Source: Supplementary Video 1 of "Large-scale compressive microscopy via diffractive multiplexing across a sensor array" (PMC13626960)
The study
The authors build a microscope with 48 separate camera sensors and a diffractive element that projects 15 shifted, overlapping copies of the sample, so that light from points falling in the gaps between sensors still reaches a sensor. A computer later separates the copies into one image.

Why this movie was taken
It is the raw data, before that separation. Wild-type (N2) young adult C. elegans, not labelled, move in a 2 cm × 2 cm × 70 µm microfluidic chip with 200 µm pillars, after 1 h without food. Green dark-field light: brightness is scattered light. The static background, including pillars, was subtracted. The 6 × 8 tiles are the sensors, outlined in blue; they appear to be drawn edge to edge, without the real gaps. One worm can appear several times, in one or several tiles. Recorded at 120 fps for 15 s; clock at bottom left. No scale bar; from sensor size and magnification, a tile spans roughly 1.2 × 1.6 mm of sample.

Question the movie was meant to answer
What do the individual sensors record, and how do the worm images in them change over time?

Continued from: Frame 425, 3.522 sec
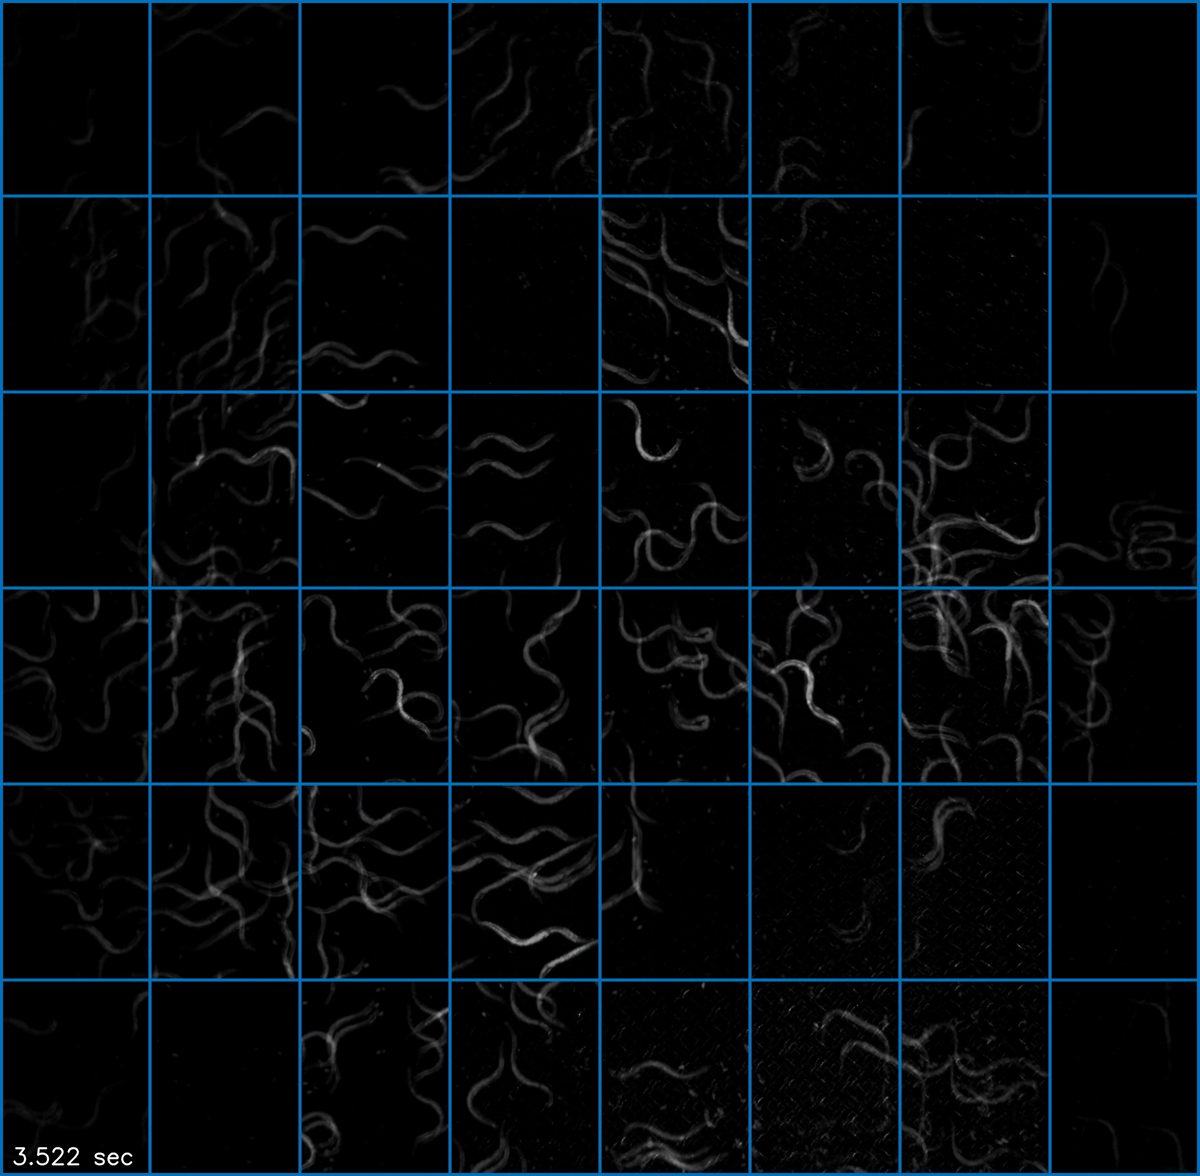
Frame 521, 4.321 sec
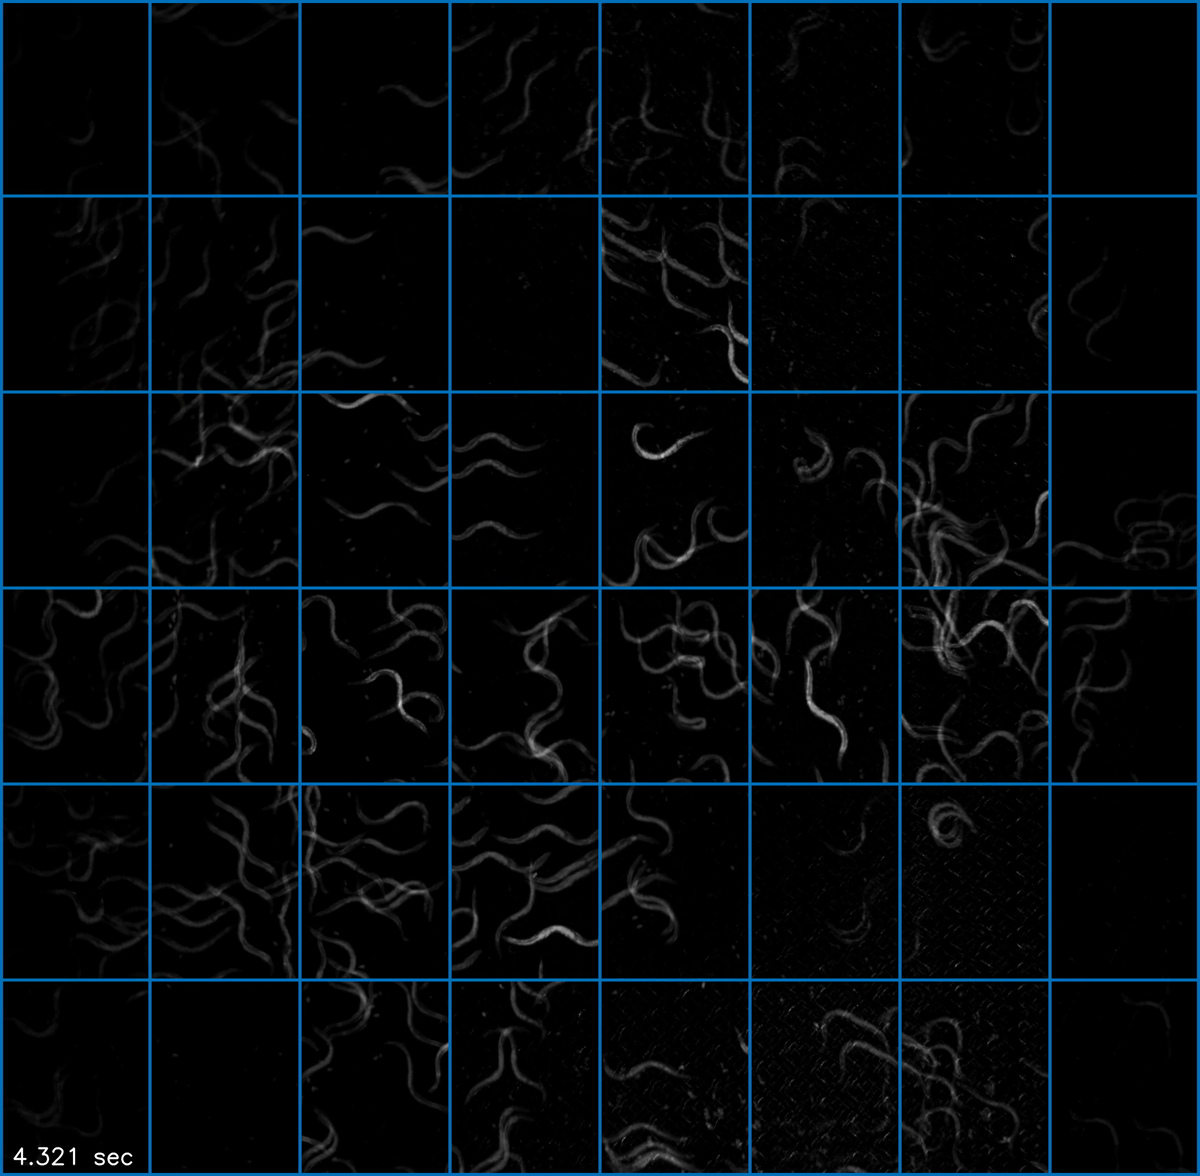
One worm now coils tightly on itself, the sharpest turn so far. In the fifth row, seventh tile, the S-shaped body tightens its upper bend into an inverted J, draws up its long arm and closes into a loop in roughly 0.6 s, then stays coiled. The coil grows from the newer bend, opposite in sign to the earlier U, which the tail has now left. Sustained contraction of one muscle band, with the opposing band relaxed, probably closes it into an omega-like turn, though overlapping copies hide whether the body truly crosses itself.

Elsewhere, runs continue. The bright worm in the fourth row, sixth tile, pulls its trailing end out of the crest and straightens as its lower end advances. The paired outlines in the third row, fourth tile, shift together by about 0.1 mm in the same direction as before, so that run has slowly resumed.

The bright body in the fourth row, third tile, stays in place and only uncurls one end. The folded bodies in the third row, eighth tile, keep sliding within the same looped outline. Activity therefore still varies between animals.

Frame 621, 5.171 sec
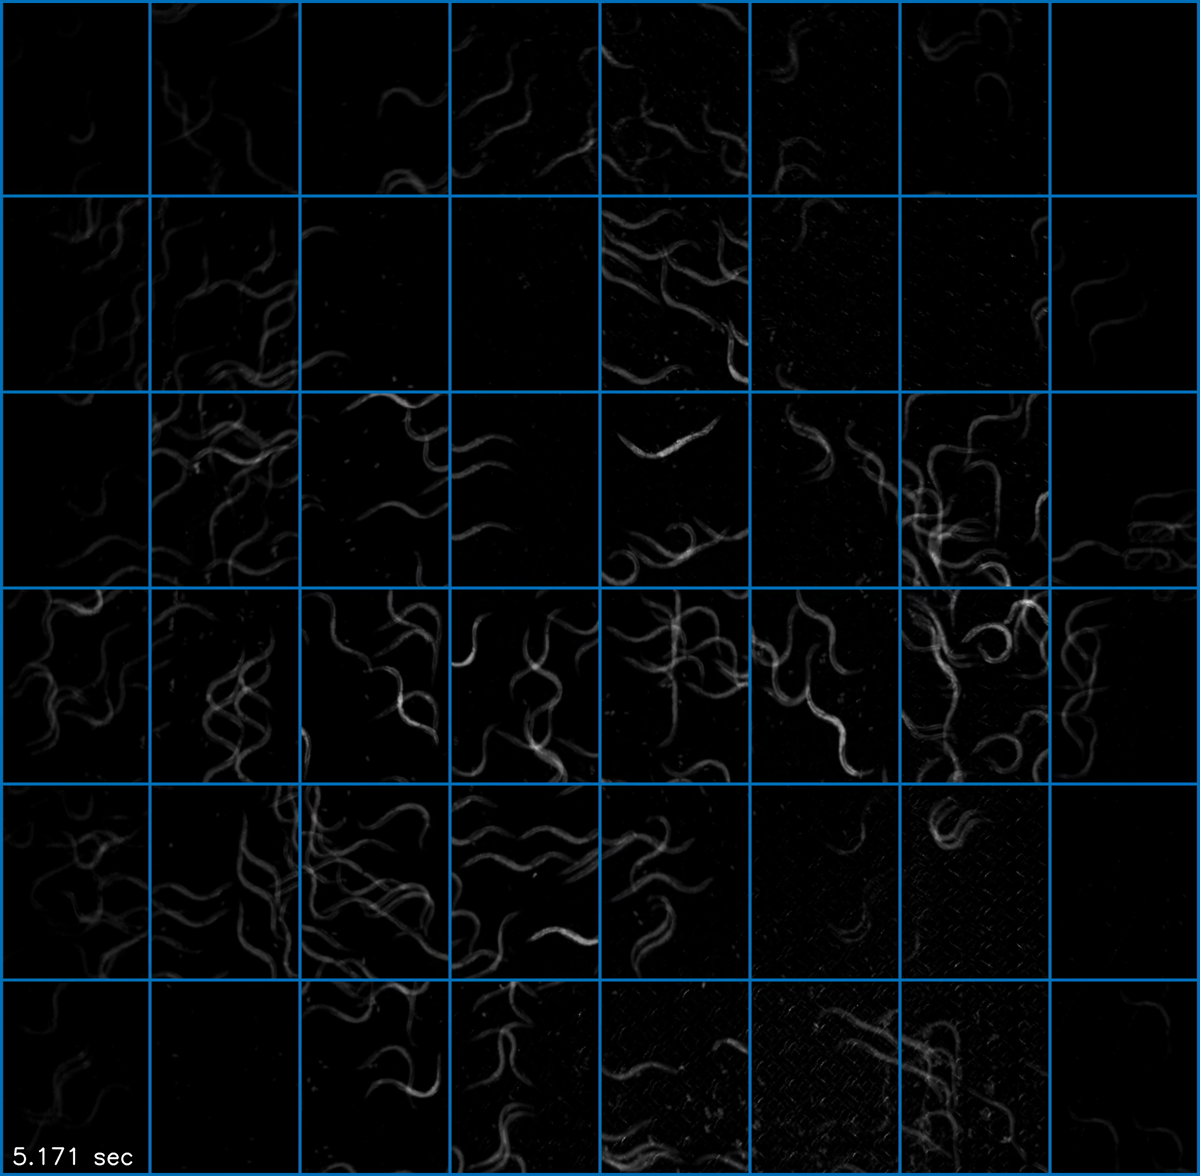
The coiled worm is now letting go of its turn as another tightens. In the fifth row, seventh tile, the coil's ends part by about 4.75 s, leaving a deep U. The one-sided contraction has eased but is not gone, as expected when a body leaves an omega-like turn. In the fourth row, seventh tile, a broad arc closes into a near-ring; similar loops nearby may be copies.

The bright worm in the third row, fifth tile, uncurls its hook into a shallow V around a nearly fixed trough. With so little travel, this was probably a local swing of one end rather than a run. In the fourth row, fifth tile, matching hooked tips straighten together, as copies of one relaxing animal should.

The paired outlines in the third row, fourth tile, draw their trailing ends along at roughly 0.25–0.3 mm/s, so sustained travel has resumed, though forward and reverse remain indistinguishable. The first-row, sixth-tile arcs still barely move.

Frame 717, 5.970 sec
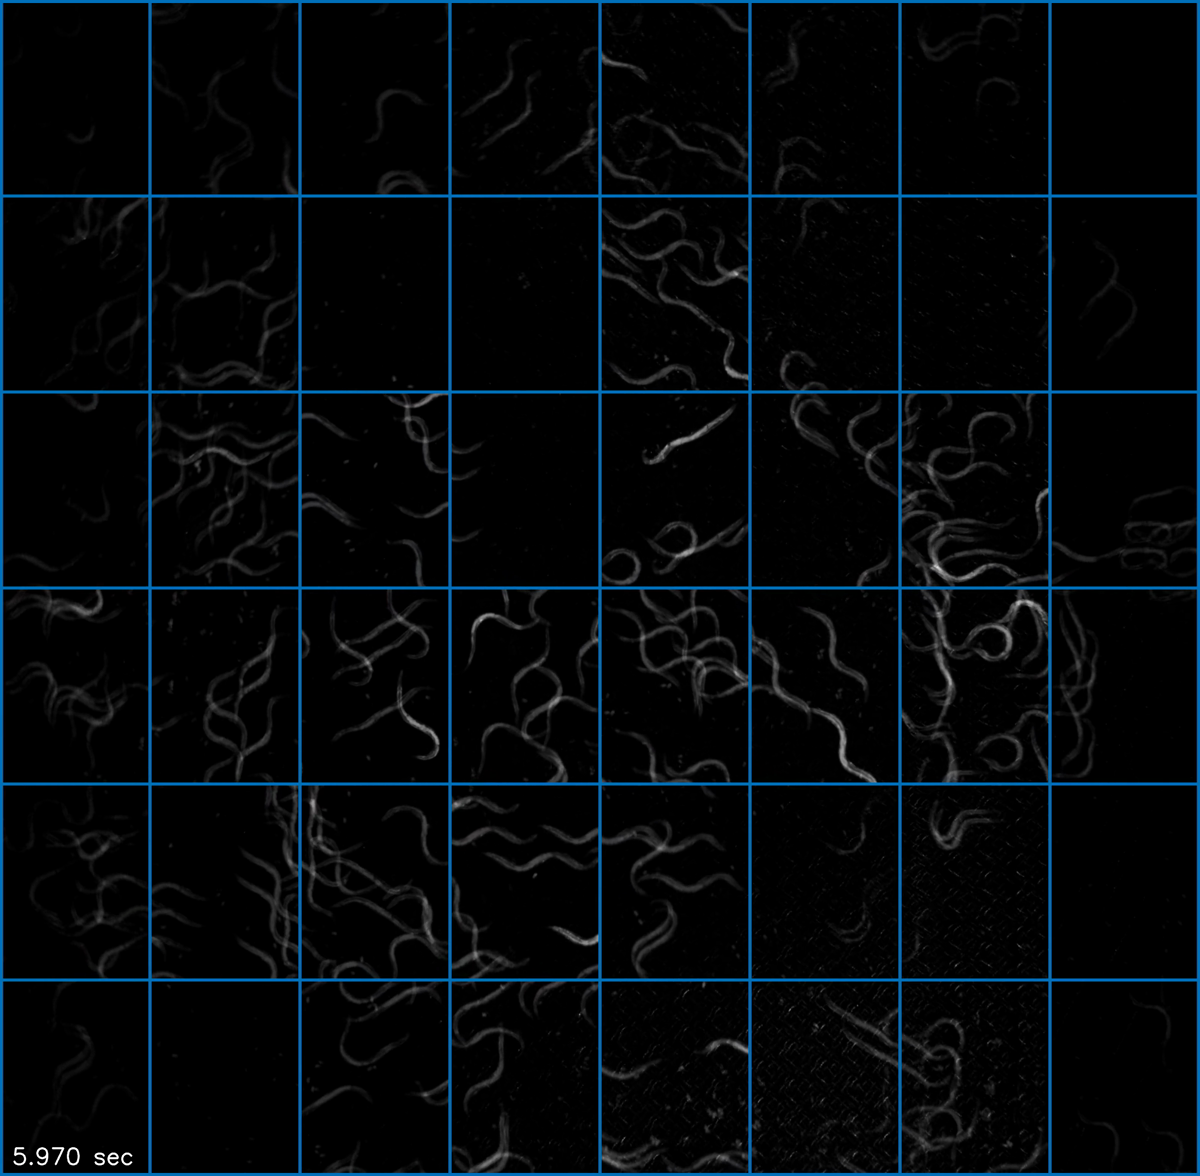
Several worms are now linking a turn to a new run. The coiled worm in the fifth row, seventh tile, keeps a bend at its base but swings one arm outward into an opposite curve. The opposing muscle band has probably taken over at that end, restarting the alternating wave.

Other turns are held. The two near-rings in the fourth row, seventh tile, keep the same shape as each other, as copies of one animal under sustained one-sided contraction should. Those in the third row, fifth tile, differ from them, so they probably belong to another turning worm.

In the fourth row, fourth tile, two outlines rise and arch over crests along matching paths, one leading end travelling about 0.5 mm in 0.8 s.

The bright worm in the third row, fifth tile, draws one arm through its trough while the other end advances about 0.2 mm, stopping at about 5.8 s as its trailing tip curls. Its local swing has thus given way to a short run.

The paired outlines in the third row, fourth tile, continue at about 0.3 mm/s and have nearly left the tile. The folded bodies in the third row, eighth tile, hold one looped outline, but their ends keep shifting along it.

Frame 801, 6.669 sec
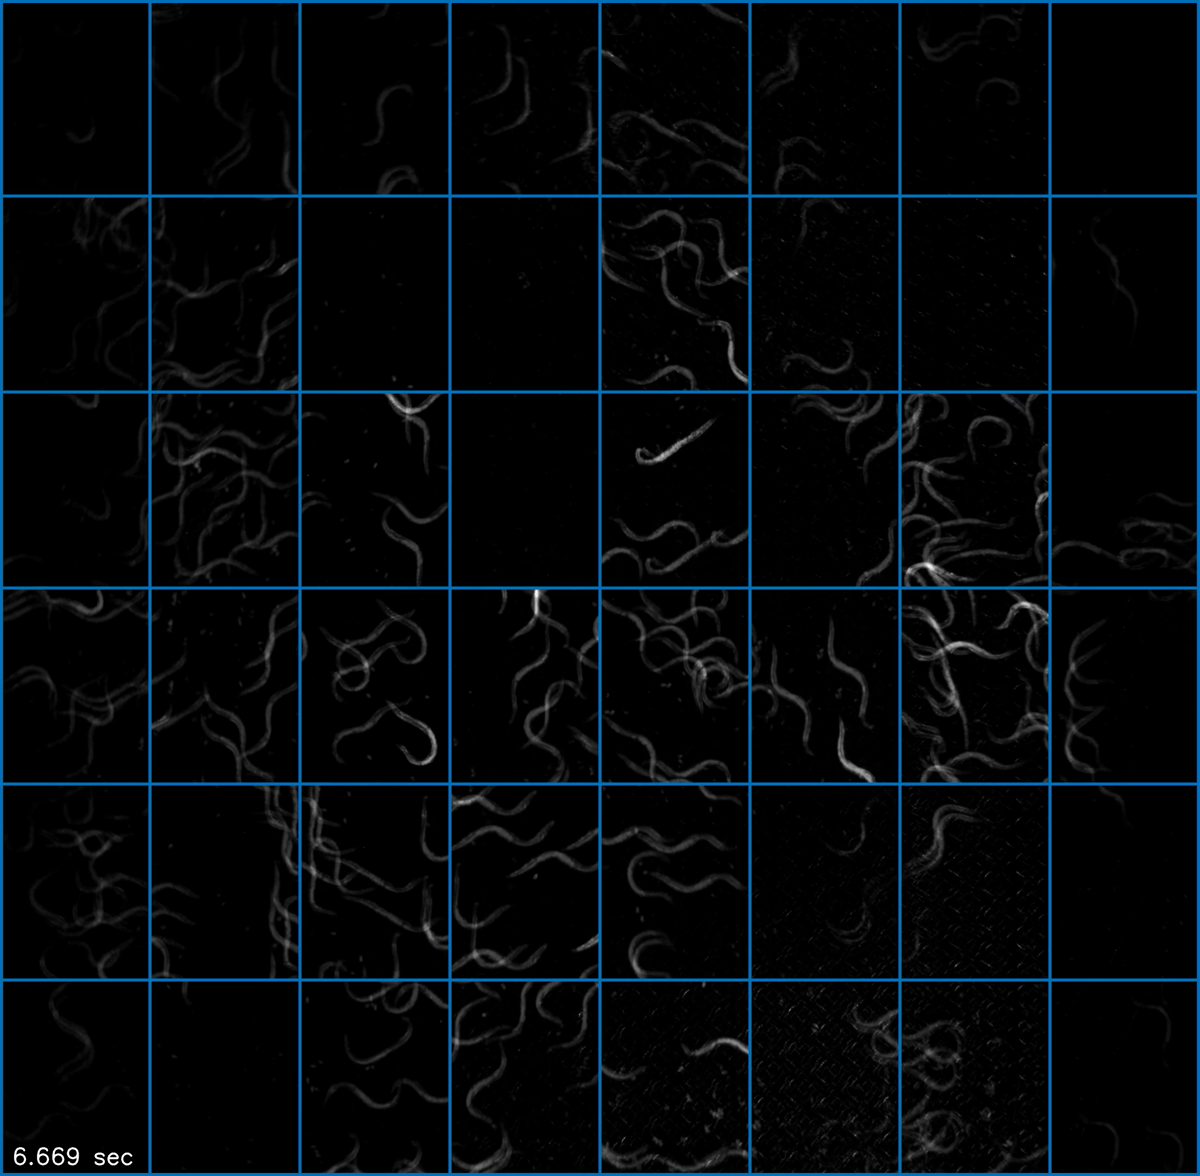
The held turns are now released into travelling undulation. The two near-rings in the fourth row, seventh tile, open together by about 6.1 s and flatten into the same shallow wave, which strengthens the copy reading. The near-rings in the third row, fifth tile, open almost 0.2 s later into a different shape, so a second worm is probably leaving a turn. In both, sustained one-sided contraction has probably given way to alternating muscle activity. The formerly coiled worm in the fifth row, seventh tile, likewise drives one end down past its bend into an S.

A new turn may be starting in the fourth row, third tile, where two outlines curl the same end into deep hooks, although an ordinary deep bend remains possible.

In the fourth row, fourth tile, the bright worm pulls its trailing part through the crest and out past the upper edge, so that run continues.

The bright worm in the third row, fifth tile, has switched direction. The end that was advancing draws back by 0.15–0.2 mm while the other tip curls tighter and takes the lead. Whether this is a change into or out of backward crawling cannot be told without the head.

The first-row, sixth-tile arcs stay still.

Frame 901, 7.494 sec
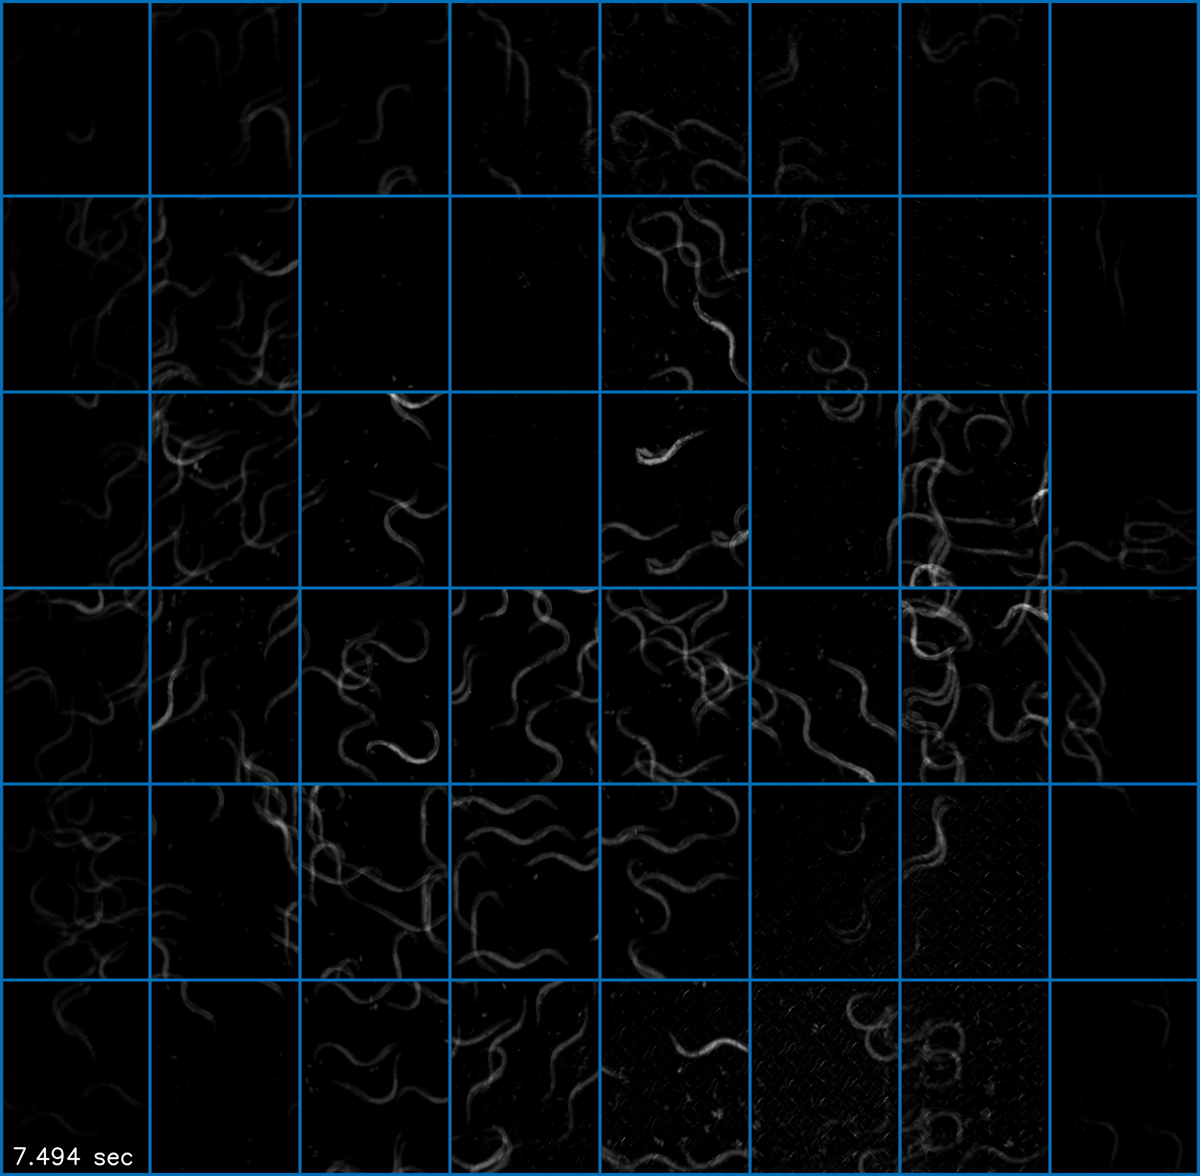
One worm converts a deep hook into a change of course while others tighten new turns. In the fourth row, third tile, the bright body draws its long arm over the crest and pushes the hooked end out the other way, nearly reversing its heading. The bend I flagged was therefore a real turn, with the body threading through it as a travelling wave. Its direction along the worm suggests the hooked end leads.

In the second row, sixth tile, a shallow curve winds into a C joined to a near-ring at the lower edge, probably through strong one-sided contraction. In the fourth row, seventh tile, long bodies give way to stacked arcs and loops, though overlap hides the individual paths.

The fourth row, eighth tile, outlines straighten together, then bend again, as alternating muscle contraction would produce. In the third row, fifth tile, the bright worm's straight end draws in by roughly 0.1–0.15 mm while the curled part folds back along the body, so it is sliding into a tighter fold. The first-row, sixth-tile arcs hold their posture until about 7.3 s, when their free ends just begin to extend.

